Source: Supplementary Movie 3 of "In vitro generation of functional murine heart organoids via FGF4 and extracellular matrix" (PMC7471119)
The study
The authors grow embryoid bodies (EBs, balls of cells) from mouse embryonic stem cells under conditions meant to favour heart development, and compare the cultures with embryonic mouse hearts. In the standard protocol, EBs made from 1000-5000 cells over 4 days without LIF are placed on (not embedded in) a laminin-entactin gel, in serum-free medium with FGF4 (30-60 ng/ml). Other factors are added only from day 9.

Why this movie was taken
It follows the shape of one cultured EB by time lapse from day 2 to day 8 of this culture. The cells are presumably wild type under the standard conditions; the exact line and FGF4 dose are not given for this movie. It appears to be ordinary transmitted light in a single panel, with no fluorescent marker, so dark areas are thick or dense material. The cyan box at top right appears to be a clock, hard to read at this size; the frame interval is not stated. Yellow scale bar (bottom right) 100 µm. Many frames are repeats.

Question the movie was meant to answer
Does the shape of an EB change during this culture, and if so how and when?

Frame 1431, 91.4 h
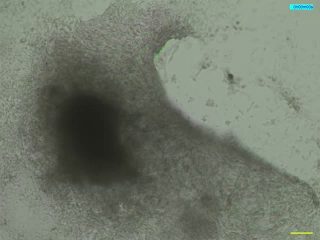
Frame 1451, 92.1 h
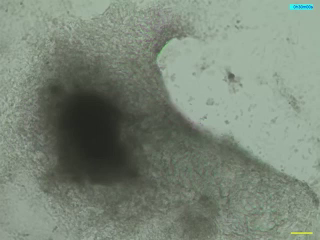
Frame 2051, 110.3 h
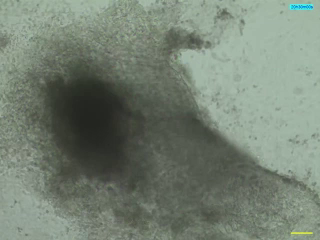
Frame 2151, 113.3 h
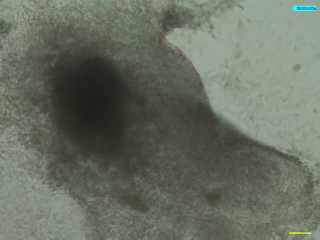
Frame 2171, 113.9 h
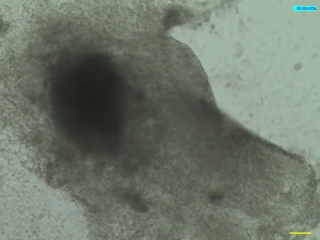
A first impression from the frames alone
Two separately moving flank domains meet at a fixed kink tied to the core by a crease or cord. Frames show a thin dark line from the core to the flank at 97.4-105.6 h, later a darker wedge, reaching the rim at a kink. Colour fringes change at that kink. The two segments share a hue at about 97 h and 101 h. At 105.6 h only the upper is strongly fringed. At 109.7 h and 117.9 h they differ (opposite hues at 117.9 h). My notes described the wedge and the opposed movement but did not link them. Inference: the line may be a fold, taut cable or stiff seam acting as a mechanical node between two contractile domains. A varying phase relation would fit two weakly coupled pacemakers, or one wave sampled at random phases. A regional boundary in a beating crescent-like sheet is not explained by the background. A passive pivot at a thick ridge is the main alternative.

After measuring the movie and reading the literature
Two beating regions move in locked step
In one beating mouse stem-cell sheet, two parts often move in opposite directions, but one part's movement predicts the other's in 39 of 45 time points, so they share one repeated beat rather than keeping separate time, and the dark crease near them is not shown to be the dividing line.

This is one embryoid body. The delay between its regions, its electrical activity and the mechanical role of the crease could not be tested from the movie.

About four days into culture the sheet starts to beat. The camera takes red, green and blue one after another, so moving tissue gains coloured fringes. Fringe energy is flat until about frame 1400, then rises three- to fourfold. I used the shift between colour planes as the motion measure; a known synthetic shift came back with the right sign and about 20% too large.

The description is partly right. A thin dark line runs from the core to the flank, with a darker wedge at the kink later. The flanks above and below move differently, and opposite movement near 117.9 h is real.

The inference of a varying phase fails for frames 1481-2145. The upper flank's state predicts the direction of the lower flank's movement in 39 of 45 time points, even when only frames at least four hours away are used; shuffled data give 11, and 16 at the 95% level. Among frames where both flanks move it is 22 of 23. Quiet frames and the clearing show no prediction. Same-direction (20) and opposite-direction (24) samples therefore look like one cycle caught at different phases.

Some results go the other way. Three of 15 matched states disagree. Prediction falls from R2 0.74 to 0.34 when six hours are excluded, though it falls within a flank too. In 8 of 45 frames one flank moves alone. After the reframing, prediction is weak everywhere, so later locking is untested. One wave, two pacemakers locked one to one, or one flank pulling the other all remain possible.

The link to the crease is not shown, and not excluded. On the rim the motion node lies about 55-70 um above the line. In the sheet the best estimate is below the line, but its interval includes it; 15.5% of resamples reach it. A synthetic boundary at the line was recovered within 2 px. Amplitude does not fall across the line. Stretch along it is low, but lower just below it. A passive pivot fits the opposed rim motion and is inferred.

Movie 2 has one beating horn and no such line that I saw. The paper uses this movie for shape; Figs 1, 3, 4, 9 and 10 do not show regional timing in it. Beats propagating across the crescent and embryoid bodies are published in PMC5059139. I conclude: an ordinary coordinated beat in a bent sheet.

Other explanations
1. Two independent pacemakers: rejected for 1481-2145 (39 of 45 against shuffled 95% of 16). 0.02.
2. Two pacemakers locked 1:1: not separable from one wave here; needs calcium or voltage imaging. 0.1.
3. One flank contracts and pulls the other: fits the locking; the 8 frames with one flank alone do not decide it. Untested. 0.25.
4. Line as taut cable or stiff seam. For: low stretch along it (0.33 px per 47 px against 0.61-0.81 at y=75-105), and the boundary interval includes it. Against: stretch is lower just below it (0.25 at y=125); rim node 55-70 um away. Needs cutting. 0.15, compatible with 2 or 3.
5. Slow drift making neighbours alike: rejected, since locking survives 6 h exclusion and within-block shuffles.
6. Camera or codec artefact: rejected; fringes start with beating and follow tissue. Under 0.02.

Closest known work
Nearest: PMC5059139 (opened by keyword): calcium transients propagate laterally across the mouse crescent, even through non-contractile tissue, and large waves cross day 7-8 EBs. Same: separate moving regions share one propagated beat. Differs: calcium imaging, no crease. Left as new: only that this one crescent-like EB sheet is locked for about 20 h with opposed flank motion. PMC4710702 (opened by keyword): regional calcium synchronisation in iPS cardiomyocyte clusters; same question, disaggregated human cells. PMC7471119 Fig. 10a (opened): two regions activated in sequence at a later stage. PMC7552607 (not opened; abstract): synchronisation of chick heart fragments.

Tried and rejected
Rim tracing in a check ran through tissue in many frames and was redone; its correlations and kink positions are not used. Linear correlation of the flanks is near zero and would suggest independence; state prediction was used instead. My first version excluded only adjacent time points (0.7 h); a check extends this to 2, 4 and 6 h. Fixed boxes after reframing were weak: R2 -0.61 to -0.05, p 0.006-0.07. Data-driven regions there gave 0.21 upper to lower and -0.00 lower to upper. Neither is read as unlocking. Search a check found nothing relevant.

